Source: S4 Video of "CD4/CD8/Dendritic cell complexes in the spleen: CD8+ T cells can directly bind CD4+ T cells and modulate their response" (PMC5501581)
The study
The authors image the exposed, intact spleen of living, anaesthetised mice by two-photon microscopy to study the first encounters between naive T cells and antigen-bearing dendritic cells (DCs). Irradiated female Rag2-/- mice received GFP+ bone marrow from male Rag2-/- mice, so the DCs derived from it carry the male antigen. About 3.5 days later they received CD4+ and CD8+ transgenic T cells specific for that antigen.

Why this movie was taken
To follow a CD8+ T cell and an antigen-bearing DC in the splenic red pulp, 4-6 h after T cell transfer. Green: GFP, DC. Red: DsRed, CD8+ T cell. Blue: CellTrace Violet, the label of CD4+ T cells; for another movie of the study the authors call small blue spots cell debris. White lines are cell trajectories. Single panel, collapsed z-stack (typically 21 planes), one stack every 60 s; printed clock 0 to 59 min. Scale bar 15 µm.

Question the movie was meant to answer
How do the CD8+ T cell and the DC move and behave relative to each other over the recording?

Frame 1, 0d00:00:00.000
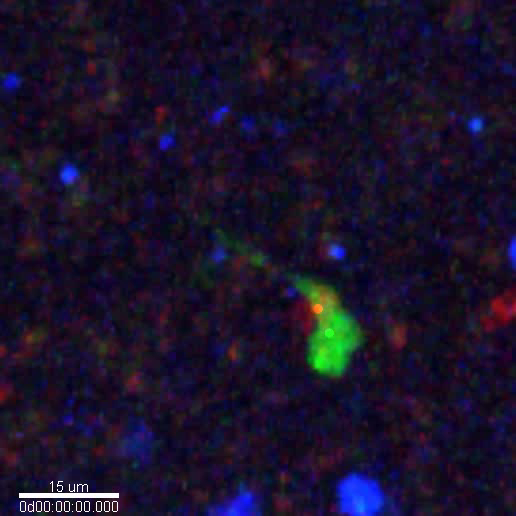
The spleen filters blood, and its red pulp is a meshwork where T cells arriving from the circulation can meet antigen-presenting cells before or instead of reaching the white pulp T zones. Here the GFP+ DC comes from male marrow and so should display male peptide on MHC class I, which the transgenic CD8+ T cell recognises. Rag2 deficiency leaves the host and donor marrow without lymphocytes of their own. Naive T cells normally crawl quickly and scan DCs briefly; in lymph nodes, strong TCR signalling makes them slow or stop and hold on. The recording tests whether this pair separates, stays put together, or travels together.

At time zero the two cells are already associated, so the first encounter came earlier. The DsRed+ T cell lies along the narrower part of the DC, partly beside it and partly overlapping it, with the tracked cell centres only about 4 µm apart. In a collapsed stack, overlap alone does not prove membrane contact. The DC is polarised, with a bulky body and a thin, faint process extending past the T cell; whether this is a trailing tail or a probing dendrite is not yet clear. Larger CellTrace Violet-labelled cells, probably CD4+ T cells, sit apart from the pair, while the small labelled spots are probably debris.

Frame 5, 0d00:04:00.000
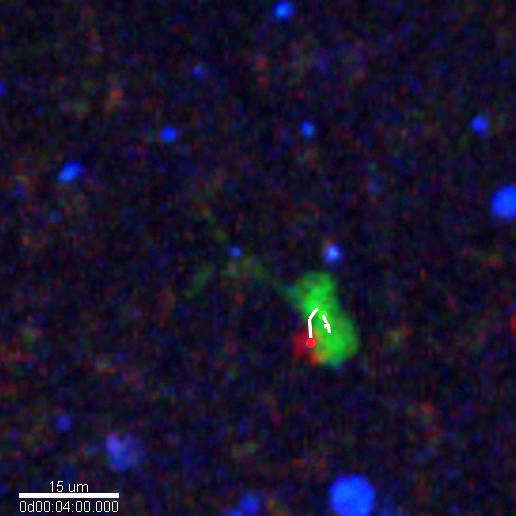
The CD8+ T cell remains associated with the DC but is not fixed to one spot. Over four minutes it slides along the DC's flank from the narrow neck to the far end of the bulky body. Its track covers about 5 µm, just over 1 µm/min. Naive T cells searching lymph nodes average over 10 µm/min [PMC4865483], but a fairer comparison is the study's antigen-free movie of spleen red pulp, where CD8+ T cells at 24 h move about 3 µm/min. The slower pace fits a T cell held back by antigen recognition while still crawling over the DC, though TCR signalling is not measured here.

The DC does not follow: its tracked centre shifts about 3 µm the other way, toward its thin process, leaving the two centres still only about 4 µm apart. Much of that shift is probably cytoplasm moving within the cell, because the neck fills out while the body stays nearly in place. A blunt protrusion appears at 3 min and is gone a minute later. The long process persists and looks forked at times, which favours a probing dendrite over a simple trailing tail.

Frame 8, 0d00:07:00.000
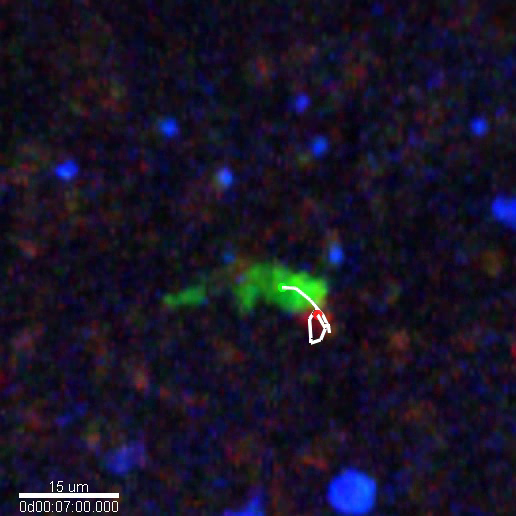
The DC has begun to migrate, with the CD8+ T cell staying at its trailing end. One branch of its forked process wins: GFP-filled cytoplasm enters the process at 5 min, the other branch fades over the next two minutes, and the surviving branch thickens and reaches further out. The rear then pulls in, carrying the tracked DC centre about 7 µm in three minutes. This fits actin-driven extension at the front with actomyosin contraction behind, though neither is labelled. The cytoplasmic shift noted earlier now looks like the start of this move, and the process is serving as a leading dendrite.

The T cell rounds the DC's rear and turns toward its direction of travel, covering about 6 µm and closing its track into a loop. Because its path bends as the rear retracts, it is probably tethered and towed, but active crawling after the DC is also possible. The centres are now almost 7 µm apart mainly because the DC has stretched; the T cell still abuts its rear edge.

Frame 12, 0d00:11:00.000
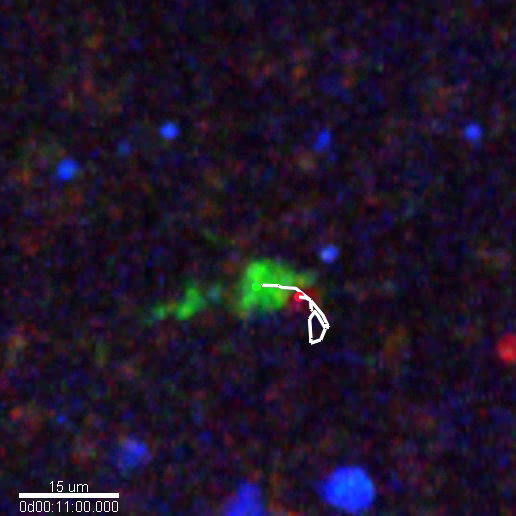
The pair now travels as a unit, with the DC ahead and the CD8+ T cell at its rear. Both tracked centres advance about 4 µm in four minutes, and the gap between them stays near 6.5 µm. The DC has slowed from over 2 µm/min to about 1 µm/min and drawn its stretched body into a compact mass, leaving a short tail beside the T cell. The T cell moves into the space the rear vacates, where DsRed and GFP partly overlap. The matched speeds strengthen the case for sustained adhesion, perhaps through an antigen-dependent synapse with integrins, but cannot separate towing from active following.

The DC is still probing: a second process emerges at 8 min, is clearest at 9 min, then thins. The earlier suggestion that one branch had "won" was therefore too final. The leading process persists, its dim link to the body probably being a thin neck. A second DsRed+ T cell, which had lain at the field edge in the first minutes and then dimmed, is bright there again by 11 min but remains far from the pair.

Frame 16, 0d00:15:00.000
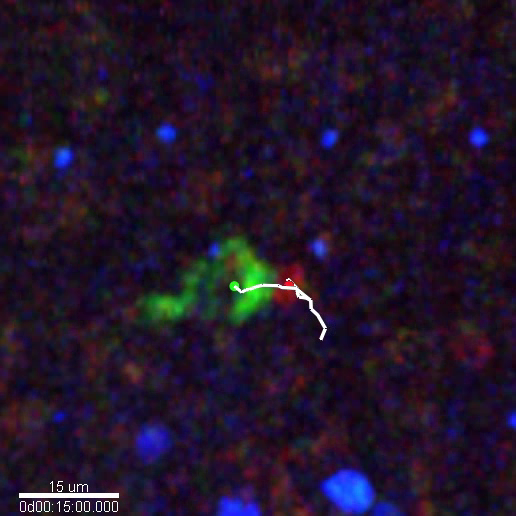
The DC changes shape more than it travels, and the CD8+ T cell stays at its rear. From 13 min the compact body opens out and sends up a limb, which by 15 min arches over to meet the leading process. The now nearly continuous GFP supports the earlier reading that body and process belong to one cell. The process has filled with cytoplasm, but its tip barely advances while the rear draws in by about 3 µm. Probably the front is anchored in the red pulp meshwork and the dim hollow is an unlabelled obstacle the DC is bending around.

The T cell climbs the rear edge until 14 min, then settles back slightly, a net move of about 2.5 µm. The gap between centres widens to about 8 µm, but the DC's centre now falls near the hollow, so this reflects its spreading, not detachment. Shifting along a retracting edge suggests a mobile contact, though towing remains possible. The distant DsRed+ T cell dims, perhaps moving out of the imaged depth, without approaching.

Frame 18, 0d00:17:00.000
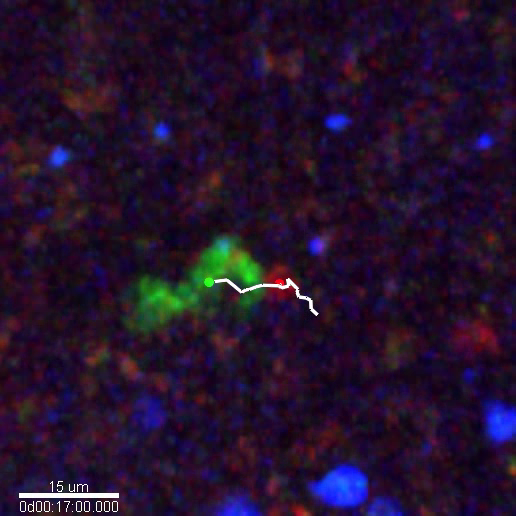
The DC resumes its advance by moving cytoplasm from rear to front. The leading process swells into a broad lobe and pushes about 2 µm beyond its earlier tip, while the lower limb at the rear fades and pulls in. The link between lobe and body is thin at 16 min and fills with GFP by 17 min, so cytoplasm is probably being driven through a narrow waist, perhaps past the suspected obstacle. The DC's tracked centre moves almost 4 µm, mostly in the second minute.

The CD8+ T cell follows by only about 1.3 µm, matching the retracting rear edge, which it still abuts. The centres are now nearly 11 µm apart, again mainly through DC stretching. Contact therefore seems to persist at the rear, whether by towing or crawling.

A CellTrace Violet-labelled cell, probably a CD4+ T cell, is closing in on the DC's front from the side. It moves about 4 µm toward the DC, mostly in the second minute, and the space between it and visible GFP shrinks from about 14 to 9 µm. A small CellTrace spot beside the DC now overlaps it; uptake of debris is possible, but so is superposition in depth. The distant DsRed+ T cell brightens again, so its earlier dimming was not a lasting exit.

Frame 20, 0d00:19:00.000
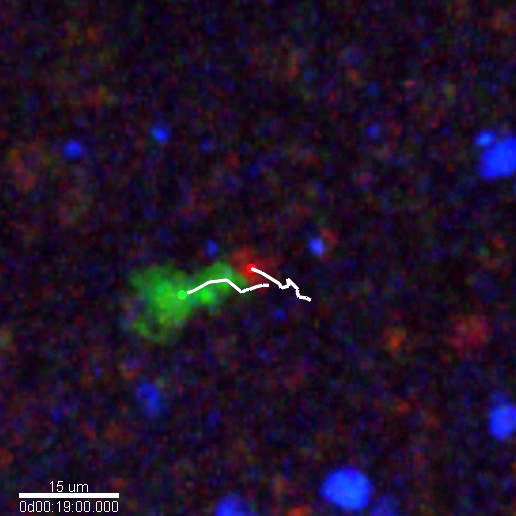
The DC completes the shift it had begun, emptying its old body into the front lobe, and the CD8+ T cell now keeps pace. The lobe broadens while its tip hardly advances. The arched rear flattens by 18 min, and by 19 min only a narrower tail links to the T cell. This fits contraction at the rear pushing cytoplasm past the waist into an anchored front, though no force is measured.

The DC's tracked centre moves about 4.4 µm and the T cell's almost 5 µm, both faster in the first minute, so their gap stays near 11 µm. At about 2.5 µm/min the T cell tracks the retracting tail, elongated along it. Such coupling favours persistent adhesion, with towing slightly more plausible than before, but crawling after the tail would look similar.

The approaching CellTrace-labelled cell, probably CD4+, comes another 2 µm closer and lies about 6 µm from the DC's front lobe by 19 min, partly because the lobe broadens toward it. The small CellTrace spot that overlapped the DC is left outside as the body withdraws, so the uptake suggested earlier is now unlikely. A larger labelled cell enters far from the pair.

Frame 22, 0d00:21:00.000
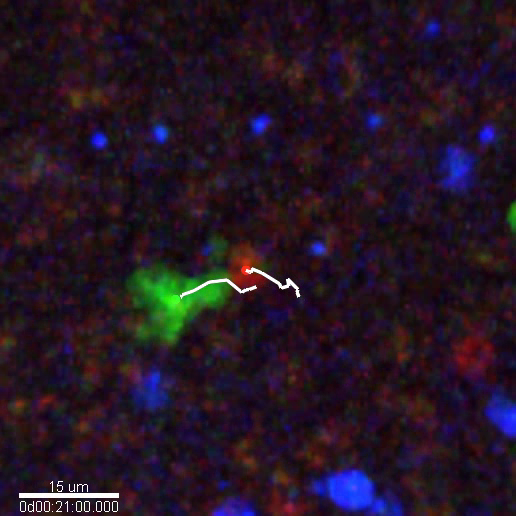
The DC pauses to probe, and the CD8+ T cell pauses with it. The tracked centres move only about 1.3 µm (DC) and 0.8 µm (T cell) in two minutes, leaving the gap between 11 and 12 µm. The DC's front barely advances but reshapes into two blunt lobes by 21 min, as if protrusion is competing in two directions. At 20 min a thin process rises from the rear limb beside the T cell; a minute later only a faint patch remains, probably a retracting process with its connection too thin or too deep to see.

The T cell stays against the DC's rear limb. Its upright outline is not good evidence of a shape change, because a small spot that looks autofluorescent overlaps its upper end. That both cells stall together supports lasting adhesion: a towed cell would stop when the tail stops, though a T cell arrested by TCR signalling could look the same.

The CellTrace-labelled cell, probably CD4+, completes its approach and lies only about 3 µm from the DC's front lobe at 21 min. One DC may now have both T cell types within reach, but a collapsed stack cannot show contact. Far away, the newly entered CellTrace-labelled cell looks two-lobed at 20 min, perhaps squeezing or two cells overlapping, then dims. Another GFP+ cell appears at the field edge.

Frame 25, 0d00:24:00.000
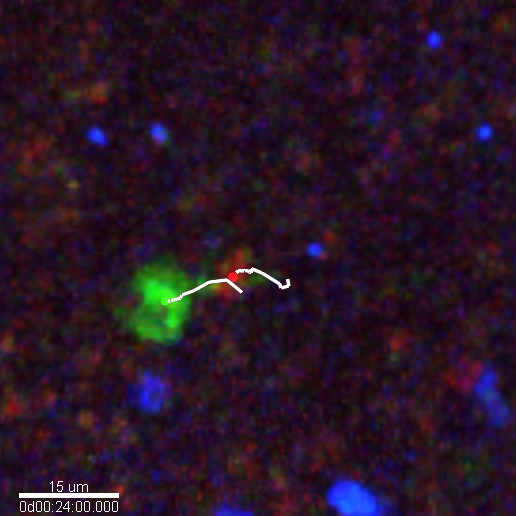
The DC finishes withdrawing its rear limb and gathers itself into a rounded body, while the CD8+ T cell remains behind it, now linked only by weak GFP. By 22 min the thick limb has thinned to a faint strand and the two front lobes have merged into a rim around dim pockets, perhaps vacuoles or gaps between membrane folds. Cytoplasm has probably been drawn forward by rear contraction. A thin process rises beside the T cell again at 23 min and is largely gone a minute later, so the DC also probes at its rear.

The T cell moves about 2.3 µm toward the DC, mostly after 22 min, and the DC's centre less than 2 µm, leaving the gap near 11 µm. The T cell now sits several µm behind the DC's main body, so continued contact depends on the strand. A thin tether could pull it, but crawling along or after it fits equally well.

Far away, an elongated CellTrace-labelled cell comes to lie beside the other DsRed+ T cell; contact is unproven.

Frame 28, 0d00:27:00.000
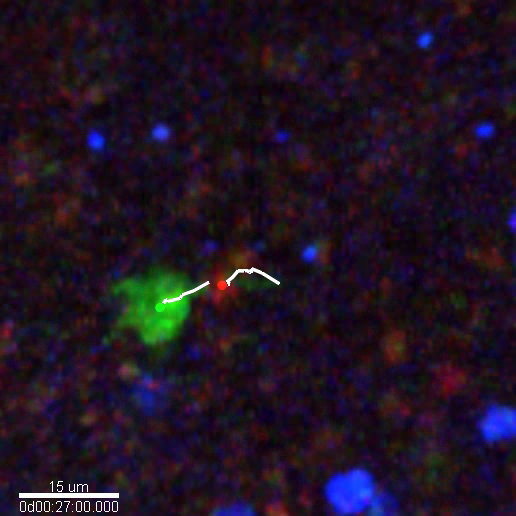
The DC has largely stopped translocating and is re-spreading its front, while the CD8+ T cell stays close behind. Its centre creeps only about 1.3 µm in three minutes. The dim pockets fill in by 25 min, which suggests transient gaps between folds rather than stable vacuoles. By 27 min blunt projections extend from the front and the edge facing the T cell is smooth, consistent with renewed actin-driven probing in several directions.

The T cell moves about 2 µm, mostly toward the DC in the first and last minutes with a slight slip back between, so the gap narrows to about 10 µm. Weak GFP still reaches the T cell at 25 min and is fainter at 26 min; at 27 min it has sunk nearly to background and a dim space of about 3 µm separates the cells. The T cell's advance beyond that of the DC could reflect a shortening tether too thin to see or active crawling. Contact is unproven at 27 min, although the pair stays together.

The nearby CellTrace-labelled cell, probably CD4+, has hardly moved since its approach and stays about 3 µm from the DC's edge, so the DC now keeps two T cells close. Lasting contact or simple confinement could both hold it there. Far away, the elongated labelled cell rounds up and separates from the other DsRed+ T cell by 26 min, so that association was brief.

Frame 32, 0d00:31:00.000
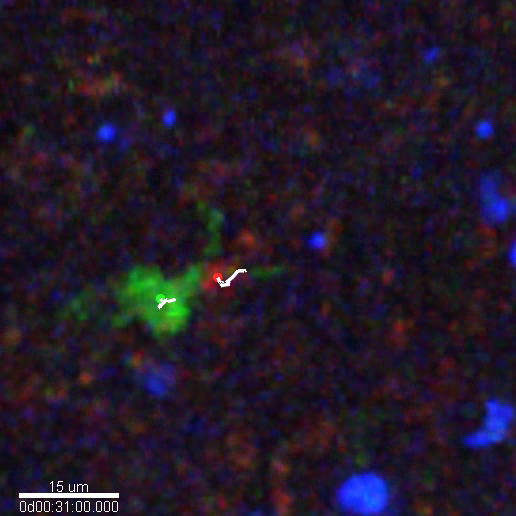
The DC stays in place and extends its rear back to the CD8+ T cell, closing the gap seen at 27 min. A limb grows from the DC's rear edge at 28-29 min, thickens by 30 min and abuts the T cell by 31 min. Two thin GFP+ strands lie past the T cell: one rises beside it, and one lies on its far side from the DC, visible from about 28 min and reaching about 10 µm beyond the T cell's centre by 31 min. Both are probably DC processes, so the T cell may be held among dendrites rather than towed at a tail's tip. Their links to the DC are not all visible.

Each tracked centre shifts only 1-1.5 µm, no more than nearby debris, so this is probably tissue drift. The gap narrows to about 9 µm. Renewed contact without T cell advance shows that the DC can sustain the association by re-extending, perhaps along a tether too thin to see earlier.

The DC's front also sends out short projections and a faint extension by 31 min. The CellTrace-labelled cell, probably CD4+, remains about 2-4 µm from the DC. The distant DsRed+ T cell fades from 29 min, possibly leaving the imaged depth, while another CellTrace-labelled cell near the field edge extends a protrusion.

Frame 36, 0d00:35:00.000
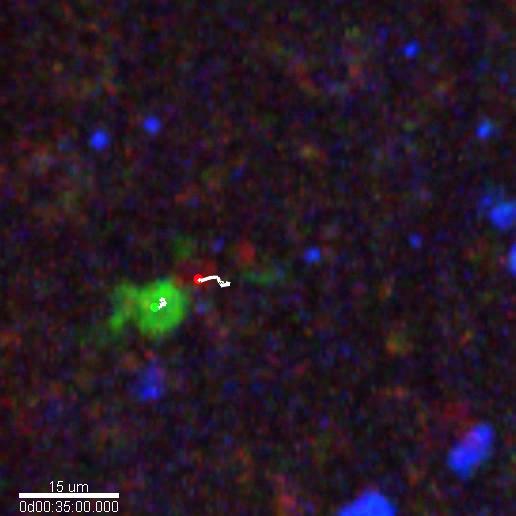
The DC has drawn in its processes and rounded up, bringing its body closer to the CD8+ T cell's contact zone. The extension at its front pulls in from 32 min, and the rear limb is absorbed until a compact, nearly round body abuts the T cell by 34 min, probably through cortical actomyosin contraction. At 33 min the process rising beside the T cell is continuous with the body, which supports the earlier view that it is a DC dendrite; it then shortens to a faint patch. The strand beyond the T cell dims and reappears without a visible link, so its ownership is still unsure.

The DC's centre shifts about 1.6 µm, roughly like some nearby debris, so it is probably not migrating. The T cell moves nearly 3 µm toward it, and their gap falls from 9 to about 6 µm at 34 min, then widens to nearly 8. Retraction of the dendrites could have pulled the T cell in, but crawling fits too.

Far away, a CellTrace-labelled cell elongates and moves; dim DsRed beside it may be another T cell.

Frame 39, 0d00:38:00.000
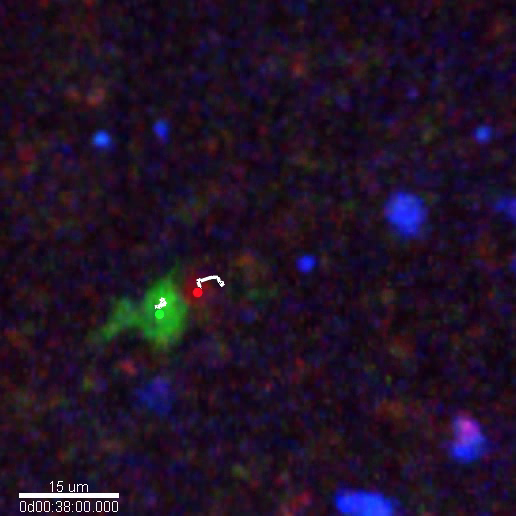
The DC leaves its rounded state and spreads again without migrating, and the CD8+ T cell stays against it. At 36 min a tapered process grows from the side away from the T cell, while the dendrite beside the T cell again joins the body. By 37 min that dendrite has become a thick limb, making the DC angular; it then shortens to a point as the far process stays out. This repeated extension and retraction suggests actin-driven probing from an anchored body, now toward both the T cell and the surrounding meshwork.

The gap between centres falls from nearly 8 to about 7 µm in the first minute, then holds near 6.5 µm. The T cell's roughly 2 µm shift along the DC's flank barely exceeds debris movement, so it is probably held in place, though its DsRed is too dim to resolve the contact.

Far away, a CellTrace-labelled cell, probably a CD4+ T cell, appears at 37 min and shifts almost 9 µm by 38 min, if it is one cell, without engaging the pair. The dim DsRed noted earlier persists beside another labelled cell, supporting a second T cell there.

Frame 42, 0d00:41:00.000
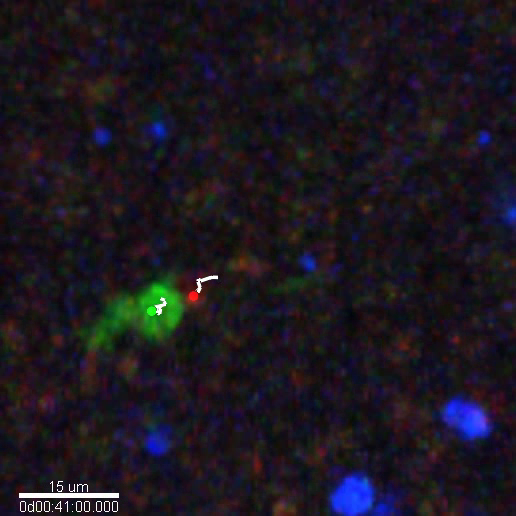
The DC stays anchored and probes mainly away from the CD8+ T cell, which remains at its other flank. The dendrite beside the T cell is withdrawn by 39 min, shows only faintly at 40 min, and is gone when the body rounds up at 41 min. The opposite process thins at 40 min, then broadens and reaches 1-2 µm further, probably as cytoplasm flows into a stable protrusion. This could precede another move, but the body has not followed.

The gap between centres holds near 7 µm. Both shift about 1 µm in the same direction in the last minute, slightly more than most nearby debris, so they may move together a little. Lasting proximity despite dendrite withdrawal fits adhesion to the DC body, though DsRed is too dim to show contact.

A faint GFP+ strand is visible again at 40-41 min, about 13-15 µm beyond the T cell. It lies on the line of the strand seen there at 31-35 min, so it is probably the same structure, a DC dendrite or a neighbour's process; no link to the DC shows.

The CellTrace-labelled cell that had stayed beside the DC, probably CD4+, appears to leave at 41 min: labelled signal is lost beside the DC and found about 8 µm further away. If this is one cell, its proximity lasted about 20 minutes. The distant DsRed+ cell sits at the edge of its CellTrace-labelled neighbour at 39 min and fades by 41 min, making that association apparently brief.

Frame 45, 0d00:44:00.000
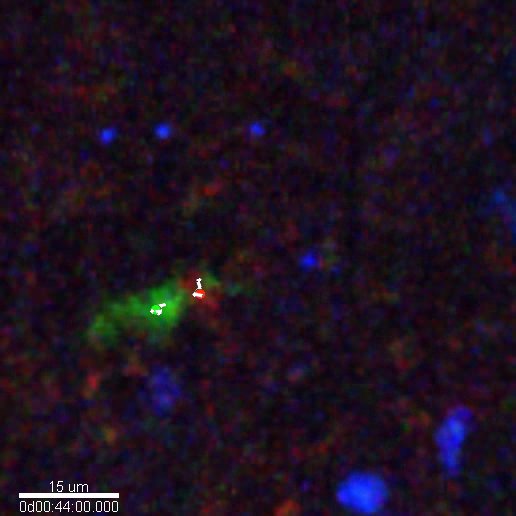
The DC re-spreads on both sides without migrating, and its GFP now flanks the CD8+ T cell. The rounded body stretches by 43 min, when the far process thins and reaches about 2 µm further before returning blunt-ended. On the T cell side, a limb rises at 43 min; by 44 min GFP lies both before and just beyond the T cell's upper part, so a dendrite probably curves around it, although overlap in depth could look the same. The DsRed is clearer again and lies close against the DC. The gap holds near 7 µm, and both centres shift about 1 µm, like nearby debris, which fits a held T cell.

The strand beyond the T cell brightens into a thin line about 10 µm long at 42 min, its near end about 5 µm from the T cell, then shrinks to a faint patch. Pointing toward the DC's own limb, it may be a DC dendrite, but no continuous link shows.

The CellTrace-labelled cell that left at 41 min, probably CD4+, comes back: it moves about 7-8 µm toward the DC, mostly in the first minute, and stops about 3-4 µm short, close to where it had lain before. A return to the same DC would fit renewed engagement, but a second cell at another depth cannot be excluded. Another elongates further away.

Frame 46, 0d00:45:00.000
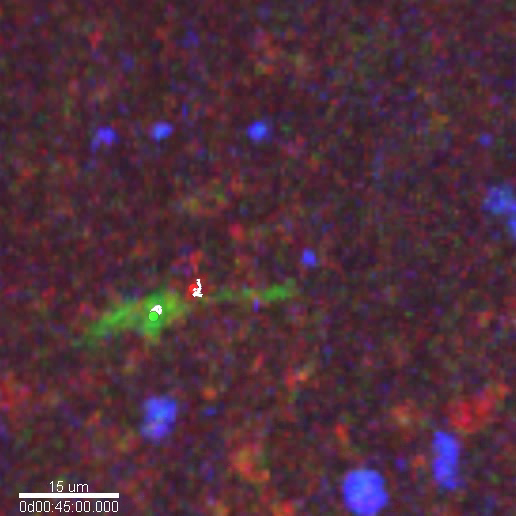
The DC stays anchored but changes from broad to slender, and the CD8+ T cell holds its place beside it. The limb that seemed to curve around the T cell is no longer visible, the far process narrows to a taper, and a short projection forms on the flank. Beyond the T cell, a GFP+ strand about 12 µm long now runs in line with the DC, thickest at its far end. It follows the line of the strand seen at 42 min, so an existing process has probably refilled or re-entered the imaged depth rather than grown anew. This favours a long dendrite passing the T cell, though a gap beside the T cell leaves a neighbouring cell possible. The abruptly brighter background in all channels is an imaging change, so brightness cannot be compared with the minute before.

Each centre shifts only about 1.4 µm and the gap is just over 7 µm, fitting retention, although DsRed is too dim to show contact.

The nearby CellTrace-labelled cell, probably CD4+, moves about 4 µm away again, so its return to the DC's edge lasted only a minute or two. A DsRed+ cell, probably another T cell, appears near the distant elongated one.

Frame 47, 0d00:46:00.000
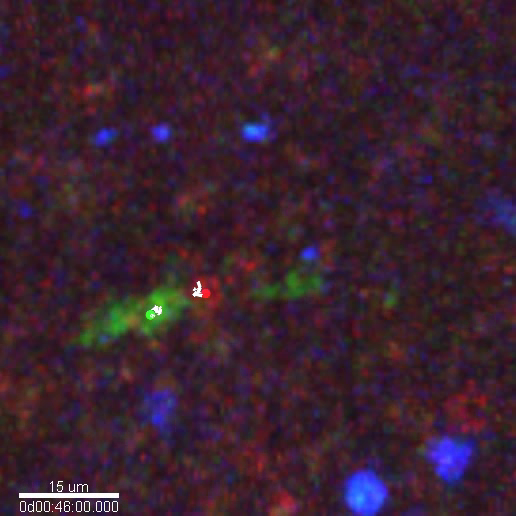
The DC holds its place while the CD8+ T cell shifts away from it, the first clear loosening of the pair in several minutes. The T cell's centre moves about 2 µm, more than nearby debris, while the DC's moves only about 0.5 µm, so the gap widens from just over 7 to about 9 µm. The DC stays elongated, fills out slightly, and loses its flank projection. The T cell may be crawling along the contact or starting to detach, but its dim DsRed makes both its centre and its edge uncertain.

The GFP+ strand beyond the T cell now fades at its near end and swells at its far end, so its signal shifts roughly 4-5 µm away from the DC. Cytoplasm moving outward within a long dendrite would look like this, and so would a separate GFP+ cell moving off. A strand recurring on this line over many minutes slightly favours a dendrite, but no link to the DC is visible.

Far away, the elongated CellTrace-labelled cell, probably CD4+, draws into a compact, irregular shape next to the fading DsRed+ cell; contact remains unproven.

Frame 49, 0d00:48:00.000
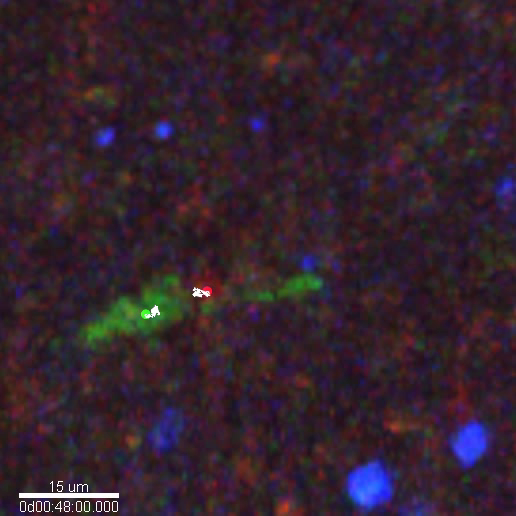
The CD8+ T cell does not continue moving away: the loosening at 46 min levels off and the pair stays put. The gap between centres widens from about 9 to nearly 10 µm in the first minute, then holds. Neither tracked centre shifts more than about 1 µm, no more than nearby debris, and the DC's part of that partly reflects its reshaping. At 47 min the DC broadens and raises a pointed projection on its T cell side, which is shorter and blunter a minute later, so it still probes from an anchored body. A small GFP patch then lies just below the T cell. This could be a fine dendrite maintaining contact, but no link to the DC is visible.

The GFP+ strand beyond the T cell dims, then returns slender in nearly the same place, so the outward shift did not continue. A structure that fades and refills in place fits a fixed dendrite better than a cell moving off, although its ownership is not shown.

The nearest CellTrace-labelled cell, probably CD4+, moves about 3 µm further off and now lies about 9 µm from the DC. The distant one rounds up as its DsRed+ neighbour fades.

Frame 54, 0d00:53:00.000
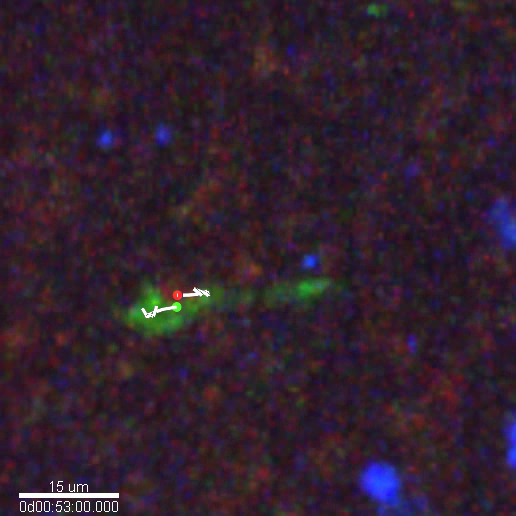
The DC pulls its body back toward the CD8+ T cell and seems to cup it, so the loosening at 46 min did not lead to separation. The gap between centres stays near 10 µm until 49 min, then closes steadily to under 2 µm by 53 min. The DC's centre advances nearly 5 µm and the T cell's over 4 µm in the opposite direction, while debris moves less than 1 µm a minute. The DC's far process retracts about 4-5 µm, so contraction is probably emptying it toward the contact side. By 53 min GFP forms a crescent around a pocket at the T cell. This could enlarge an antigen-dependent contact, but overlap in depth could look similar, and dim DsRed leaves active crawling or pulling by the DC unresolved.

GFP lies right beside the T cell on its far side at 49 min, runs from the body past the T cell into the distant strand at 51 min, and leaves a faint link afterwards. This is the first visible connection, so the strand is probably this DC's long dendrite. It may anchor the body's return.

The CellTrace-labelled cell, probably CD4+, is still about 8 µm from the DC at 50 min and is not detectable after that, so it may have left the imaged depth.

